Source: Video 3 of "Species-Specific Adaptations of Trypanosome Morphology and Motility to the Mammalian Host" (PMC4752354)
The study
The authors use high-speed microscopy to compare how four livestock-infective African trypanosomes (Trypanosoma vivax, T. brucei, T. evansi and T. congolense) move in blood, in fluids of different viscosity and among micro-pillars. Trypanosomes are single-celled parasites driven by one flagellum attached along the cell body.

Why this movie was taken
It is one of the example movies for sorting trypanosome movement into types. It shows T. evansi in a fresh, undiluted wet blood film from an infected mouse, among mouse blood cells. The strain is not stated for this movie (the study used KETRI 2479 and KETRI 4009). There is no fluorescent marker; it is a single greyscale view. The white line is the authors' tracing of the parasite's path, not part of the specimen. The paper's videos were recorded at 500 frames per second with 60x or 100x objectives, and cells were scored over 16 s; the time step of this file is not stated, and there is no printed clock or scale bar.

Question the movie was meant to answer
How does a T. evansi cell move through mouse blood over several seconds, and does its speed or direction change?

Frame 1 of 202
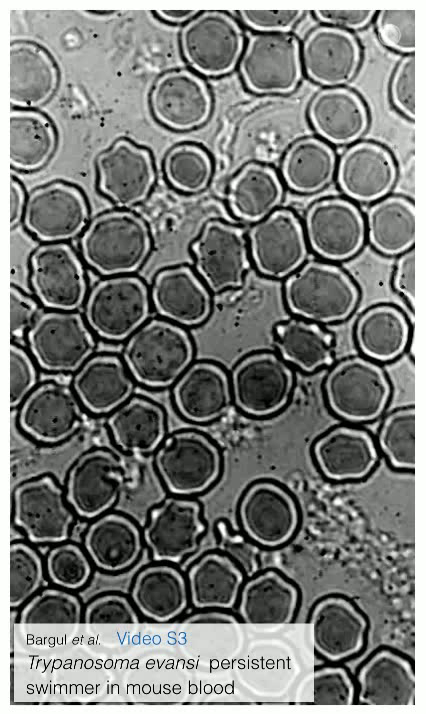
Trypanosoma evansi lives extracellularly in mammalian blood, so it has to swim through a crowd of red cells. From other work on African trypanosomes, a single flagellum emerges from the pocket near the posterior end and runs attached along the body to the anterior tip. Dynein-driven bending waves normally travel from tip to base, deforming the microtubule-supported body and pulling the cell forward, flagellar tip first, as it rotates. Reversing the wave direction can make it back up or reorient (PMC3499580). Neighbouring red cells may obstruct the parasite, but they can also give the beating body something to push against.

Here the blood is undiluted, and mouse red cells sit nearly in a single layer, many pressed into polygons against one another, with pockets and narrow channels of plasma between them. Several are crenated, with scalloped or knobbly margins, probably from drying or contact with glass in the fresh film. Granular clumps in the plasma may be platelets or debris.

The parasite is the faint, wavy ribbon in the uppermost plasma gap, visible over roughly two and a half red-cell diameters. From the authors' first small trace mark at one end, its body runs beside the uppermost red cell, bends sharply, and reaches a rounded red cell whose doubled outline and streaked interior suggest that the other end lies against or over it. One still frame cannot show beating or which end leads. The caption calls this cell a persistent swimmer; the coming frames will test whether it keeps its heading and speed among these cells.

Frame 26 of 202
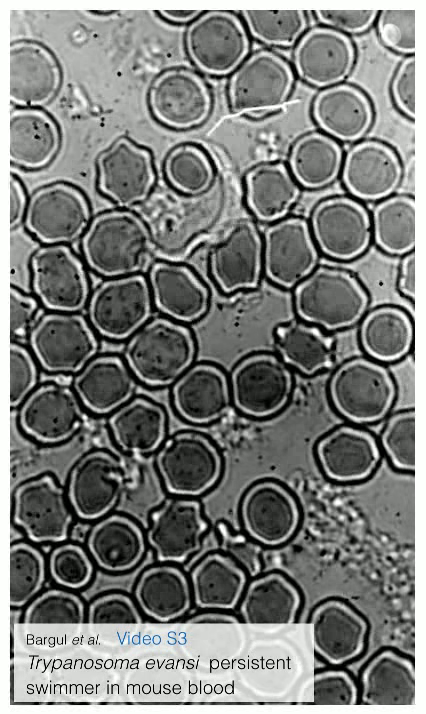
The *T. evansi* cell is swimming forward through the plasma gap among the upper red cells, bending its slender body to follow the spaces between them.

Its leading end first probes between adjoining red cells and hooks against the scalloped one, pressing it into a kidney shape. It then slips around that cell's margin into the neighbouring gap and reaches the next large red cell. The dented cell largely springs back, consistent with an elastic membrane skeleton, and the uppermost red cell relaxes into space the parasite vacated.

The traced path follows the trailing end, probably the posterior tip that the authors trace in their other videos. It advances little while the front probes, then faster once the front is clear, turning along the route the body took. Flagellar beating probably continued throughout, with contact limiting progress, but these samples cannot resolve wave direction.

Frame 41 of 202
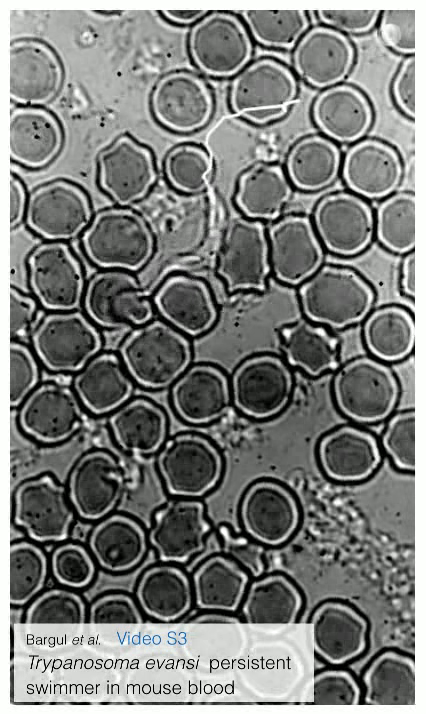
The *T. evansi* cell is still moving forward, but its front is now testing a tight junction between red cells while the rear follows around a plasma pocket with a granular clump, possibly platelets, at its far side. The leading end leaves the red cell it had been touching and wedges between two neighbours below, folding one into a deep notch. It then shifts against the other, whose interior becomes distorted by a hooked profile, probably the flagellar tip pressing into, over or under it. The first cell rounds up once released, so the indentation was elastic.

Behind this contact, the middle of the body bends sharply beside the scalloped cell, then flattens out. A flagellar wave could produce this, as could buckling while the rear advances behind a hindered front. The trace turns down the body's route with a small sideways jog, so progress persists although the front repeatedly changes direction. No sustained reversal is visible.

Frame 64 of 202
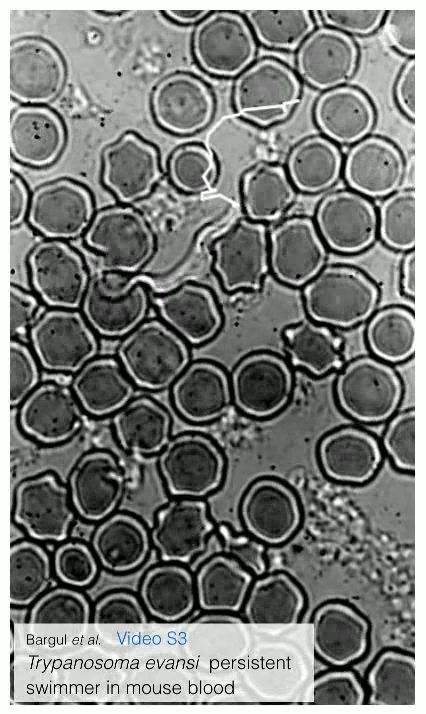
The *T. evansi* cell is nearly held up at the tight red-cell junction, although its motor is evidently still working. Its leading end has worked between two neighbours and bends repeatedly: it makes looped impressions in the lower cell, then dents the underside of the upper one, and finally distorts both. These switching dents fit a beating, possibly rotating, flagellar tip searching for a passage, though the samples are too sparse to follow individual waves.

With the front confined, the rear first jogs back and forth, then swings sideways toward the scalloped cell and pauses there. The body changes from a sharp bend around the plasma pocket to a shallow S across it, so this part of the trace mainly records tail swing, not forward travel. Flagellar forces acting against the trapped front, helped by elastic straightening of the microtubule-supported body, probably drive it. Forward progress is therefore slow here, without clear evidence of backward swimming.

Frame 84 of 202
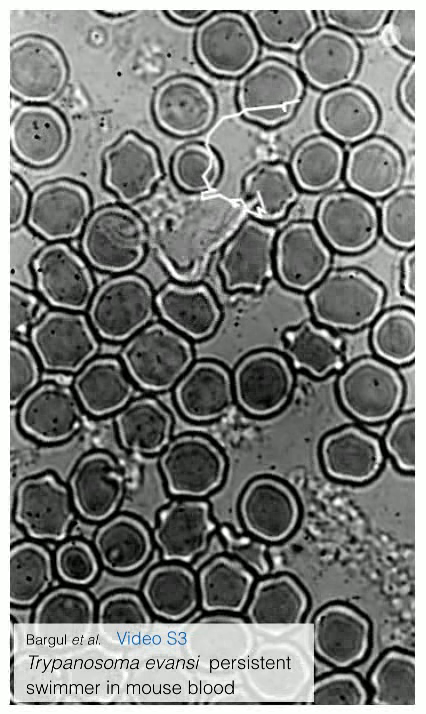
The *T. evansi* cell gives up the tight junction, backs off and redirects its front. The leading end slips out from between the two red cells and probes the side of the lower one, where its notch shifts and then disappears; both released cells round up. Meanwhile the trailing end wedges between the scalloped cell and the red cell above it. The front withdraws by a little less than one red-cell diameter and the rear moves back by less than half of one, so this is a short retreat.

The front then folds into a tight U that dents the adjacent red cell, and opens into a V as the tip reaches the upper red cell, distorting its interior. Brief flagellar wave reversal could drive the retreat: in *T. brucei*, base-to-tip beats push cells backward out of tight spaces and can fold the flagellum back into a hook (PMC3499580). Recoil of the bent body against the red cells could also do it; the sampling cannot separate them. The trailing end zigzags at its new contact, probably passing over or under the cell above the scalloped one. The parasite is reorienting, with little forward progress.

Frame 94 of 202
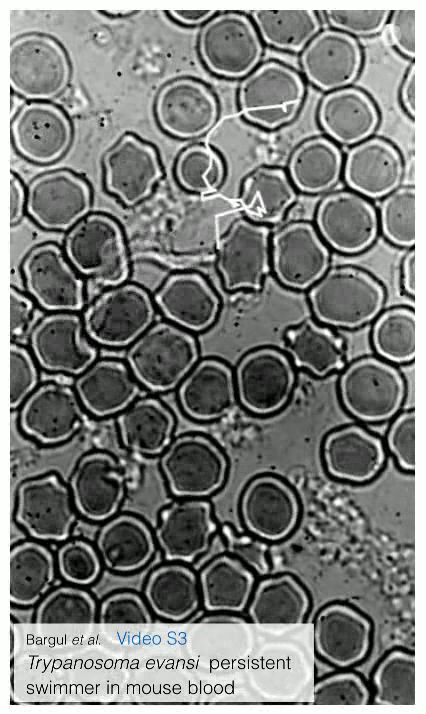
The *T. evansi* cell breaks the stalemate and swims forward again, now past the red-cell junction that had stopped it. First the V-shaped bend opens, releasing the red cell below, while the front presses the upper red cell into a kidney shape and briefly gains little ground. The disturbance then moves down through that cell's outline, so the front is probably squeezing along or partly over or under it. The parasite emerges in the seam below, parts the neighbouring cells and notches a red cell in the next row.

Behind it, the body stretches into a shallow wave across the plasma gap, and the trailing end leaves the red cell above the scalloped one, passing down beside the scalloped cell itself. Both ends now advance, so the thrust is probably tip-to-base flagellar beating, with elastic straightening perhaps helping. The retreat was therefore temporary: it let the front approach the barrier from a new angle, and the yielding red cells let the parasite through.

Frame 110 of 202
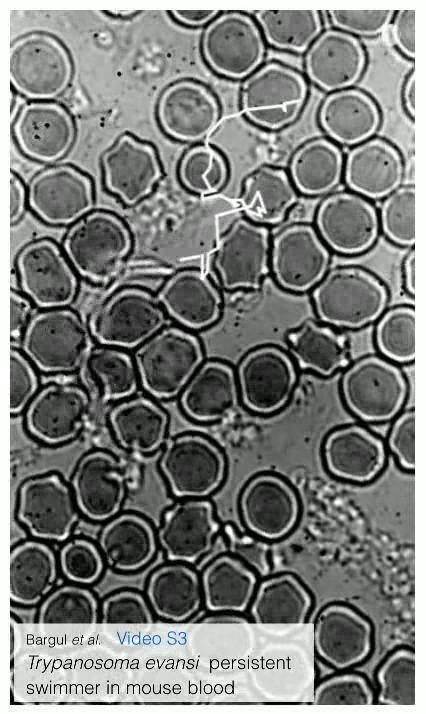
The *T. evansi* cell keeps swimming forward, threading its front down the seam between two columns of red cells while its rear follows later. The tip leaves the notched cell, which rounds up, and distorts the margin of the red cell opposite. It then pokes into the next cell below, makes a hooked impression there, and slides along that cell's side, flattening and then deeply denting it. By the end, the front seems to be reaching the plasma beyond it.

The red cell higher in the seam is dented, recovers and is dented again while the body lies beside it. This fits bending waves pressing against successive neighbours, which may give the flagellum something to push on, although wave direction is unresolved.

The trailing end first drops to the margin of the next red cell and jogs there, probably swinging with the beat, then moves quickly along the plasma gap toward the seam. Speed therefore varies along the body, but the new heading holds, and no sustained reversal appears.

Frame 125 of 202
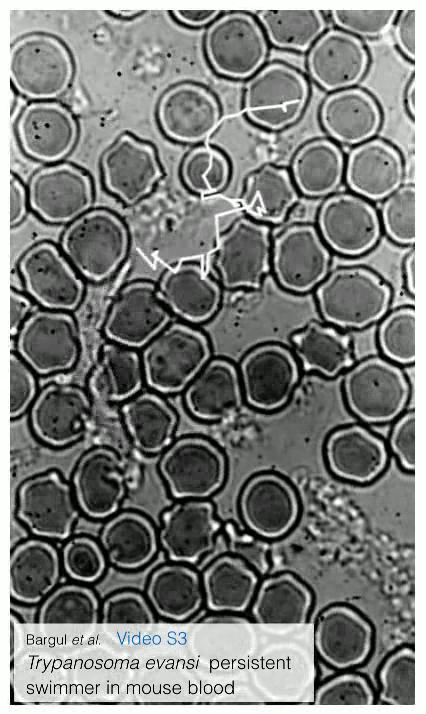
The *T. evansi* cell is feeding its length into the seam between the two columns of red cells, still heading forward at much the same modest pace. Its front works past the small red cell it had hooked: that cell's interior shows looped folds, its side is flattened, then it crumples again as the parasite presses beside, over or under it. The next red cell below is then notched on its near margin, deformed further and partly released, so the front has probably reached the granular plasma there.

The red cell across the seam is crumpled early and then smooths out, which fits a bend pressing it briefly and moving on. The wave's direction remains unresolved.

The rear swings from lying across the plasma gap to pointing steeply into the seam, hugging the round red cell at its entrance. The trace zigzags with a brief backward jog, probably the tail swinging with the beat against a hindered front, then moves on. The body has become straighter along the channel, so the red cells now guide its heading and probably also limit its pace.

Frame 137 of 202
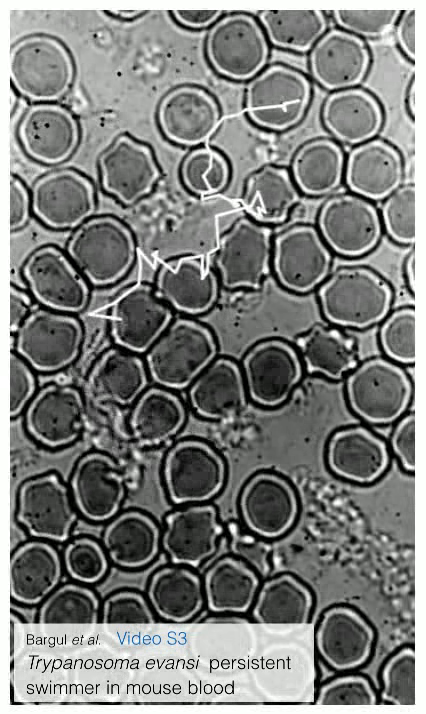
The *T. evansi* cell has drawn its rear into the seam and is swimming forward faster, its rear covering about twice as much ground per frame as before, while its front turns out of the straight channel around the lower end of the small crumpled red cell. That cell is folded early, then partly smooths as the parasite curves around it. The next red cell below develops looped distortions, is flattened and deeply dented along its near side, then rounds up again with the front apparently still against its lower margin. The tip is probably pressing beside, over or under it.

Farther back, the polygonal cell at the seam entrance is flattened while the body lies along it, then springs back as the rear passes. The trailing end pauses at this entrance, moves quickly down into the seam, then swings across it and back. That last reversal in the trace runs mostly sideways, so it probably reflects the tail's beat rather than backward swimming. Red cells are steering the front, but progress continues.

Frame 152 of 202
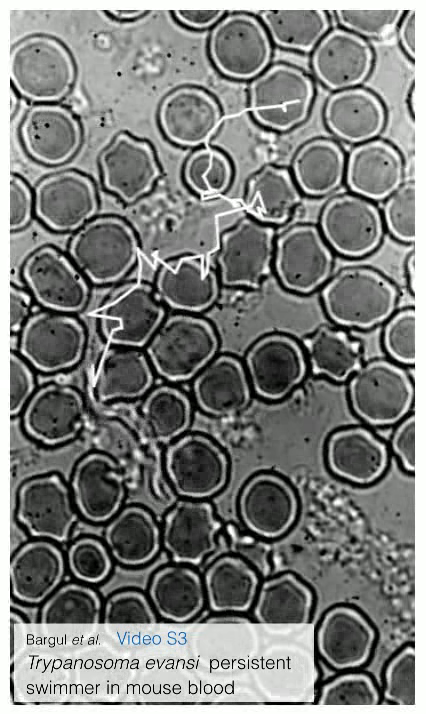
The *T. evansi* cell turns its front into the plasma channel below the last seam, then draws its rear through quickly. The leading end first reaches the next large, round red cell and dents its near side into a scalloped notch. That margin then fills out while hooked distortions appear in its interior, so the tip is probably beating beside, over or under it. As the front comes away, the red cell rounds up, and the parasite lies along its flank with its tip in open plasma.

The smaller red cell above is flattened and then released as the body's curve shifts off it. The trailing end barely moves while the front works against the round cell, then makes the longest step of this interval, straight down the seam, ending with a small backward jog that is probably tail beating. This again fits thrust held back by contact: the rear catches up once the front has room. The parasite keeps its overall heading, without sustained backward swimming; wave direction remains unresolved.

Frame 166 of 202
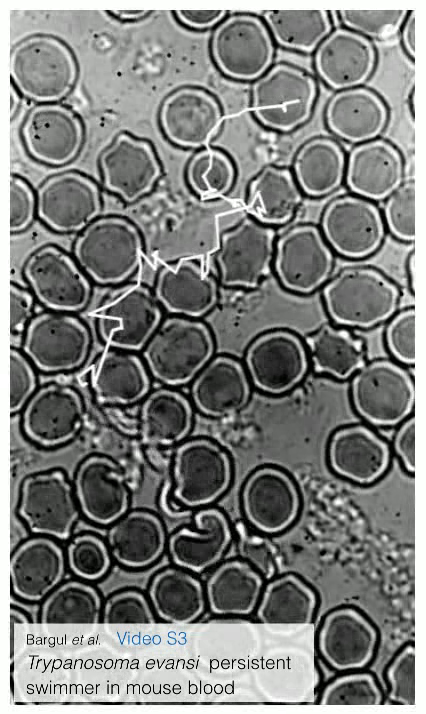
The *T. evansi* cell is using its free front to probe the next row of red cells, while its rear makes almost no headway. The leading end first crosses the plasma pocket and flattens the nearest red cell, then folds it into a kidney shape. It comes away, the cell rounds up apart from a briefly flattened side, and the front swings back along the large round cell's flank. It next drives into the neighbouring crenated red cell, which wraps around a hooked notch and loses much of its scalloped outline, probably because the push stretches its membrane.

As the tip digs in, the body behind it bends sharply and dents the large round cell, so that cell may be bracing the push. The trailing end meanwhile zigzags back and sideways at the seam exit. Tail beating or recoil explains this better than backward swimming, because the front keeps pressing onward. Progress is again limited by contact as the front chooses between gaps; wave direction remains unresolved.

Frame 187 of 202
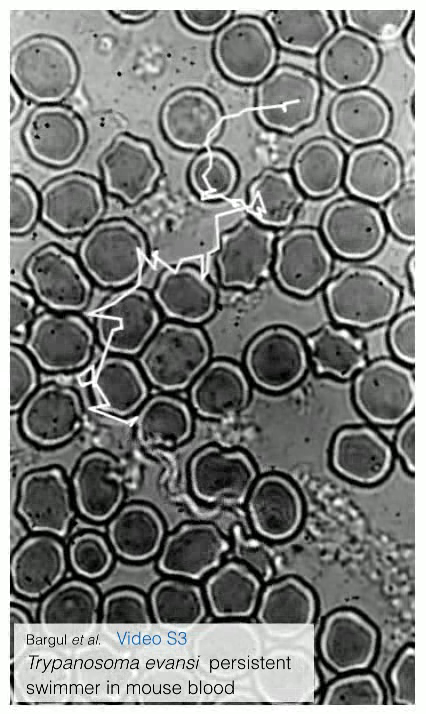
The *T. evansi* cell pulls its rear out of the seam, then swings its front away from the lower, crenated red cell into a different gap. That cell first springs out of its notch and regains much of its scalloped margin. The tip then works beside, over or under it, notching its edge once more and making shifting looped folds in its interior, and briefly notches a red cell in the row below. The crenated cell is deeply dented again, then released with a more angular, less scalloped outline. By the end, the front presses the underside of the large round cell, and ring-like distortions in the neighbour across the gap suggest that the tip has reached it.

The trailing end covers most of its distance early, jogging sideways and then crossing to the small red cell below the seam, where it almost stops while the front redirects. With the rear drawn in, the body lies in tighter waves across the plasma pocket, deeply denting the large cell as it shifts. Flagellar bending against these contacts probably turns the front. Unlike the earlier retreat, the rear does not back up for long, so this looks like steering during forward swimming.

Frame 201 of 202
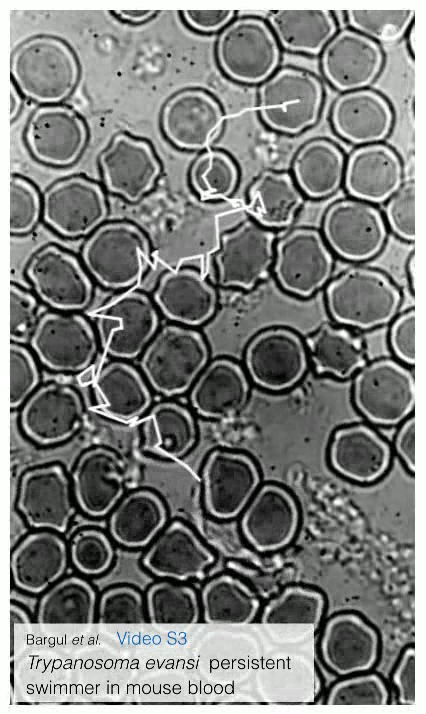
The *T. evansi* cell breaks through the new gap, and its rear then catches up quickly. The front slides along the underside of the large red cell and enters its neighbour's outline, streaking the interior as if passing over or under it. It then turns down that cell's side, flattening it into a straight edge, and reaches the small crumpled cell below, which folds into thin profiles.

The trailing end steps around the small red cell below the seam and nearly stops while the front makes this turn. It then makes a long run across the plasma pocket to the large cell's flank, as the tight waves straighten. The large cell loses its underside dent and becomes elongated, while the lower red cell is pulled or squeezed toward a triangle.

Stored bending may add to flagellar thrust, but wave direction remains unresolved. Across the movie, the parasite persistently travels forward with one clear brief retreat; its speed and heading change repeatedly as red cells block, steer and yield.

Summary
*T. evansi* swims among red cells as a flexible body driven by its attached flagellum. From other work, tip-to-base waves normally pull it forward; wave direction is unresolved here. The movie gives no time scale, so times are frame numbers. The parasite starts in the uppermost plasma gap, reaches the next red cells by frame 26, then wedges its front into a tight junction and nearly stalls (frames 41–64). Both ends back off a short way and the front folds and redirects (64–84). It then squeezes past the barrier (84–94), enters the seam between two red-cell columns (94–110), and draws its rear through it (110–152). In the plasma pocket beyond, the front probes and leaves two red cells (152–187), then takes another gap; the rear follows in a long run (187–201). Most dented red cells spring back once released, so they act as elastic obstacles that block, steer and perhaps brace the swimmer. The trace follows the trailing end.

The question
The parasite swims persistently forward but unevenly, and both speed and direction change. Its trailing end advances a net distance of roughly six red-cell diameters by frame 201, along a kinked traced path about two and a half times as long. Per frame, it makes little headway when the front meets tight contacts (frames 41–84, 152–166), moves at an intermediate pace while entering the seam (94–125), and goes several times faster when the front is freed or the rear catches up (84–94, 125–137, 187–201). At 137–152 a long pause ends in one large step. Direction changes most at 64–94, including one brief retreat, and again at 166–201. The movie answers the direction question clearly and the speed question only partly: relative changes are visible, but without a time step or scale bar no true speed follows. Many small zigzags are probably tail beating. It shows one cell, in a thin film.

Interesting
First, the two ends advance out of step: the rear waits while the front probes, then catches up (frames 137–152, 187–201). The bent body may store elastic energy during stalls. The pattern is fairly certain, the storage a guess. Tracking both ends and body curvature at 500 frames per second, in pillars of varied spacing, would test it.

Second, the retreat at 64–84 precedes passage at a new angle. In *T. brucei*, beat reversal lets cells back out of narrow pillar arrays, and reversed beats can fold the flagellum into a hook (PMC3499580), much like the U seen here. Passive recoil could look the same; I am unsure which acted. Curvature kymographs would separate them, and repeated encounters with dead-end channels would show whether retreat reliably follows blockage.

Third, red cells yield deeply and mostly recover. A crenated cell loses much of its scalloping under contact (152–166), regains it on release (167–170), and after more contact ends nearly triangular (201). Earlier work reported that *T. brucei* displaces red cells without deforming them (PMC3499580), so crowding in this thin film probably matters. The deformation is clear; its effect on swimming speed is a guess. Comparing swimming among normal and chemically stiffened red cells at equal density would test this.

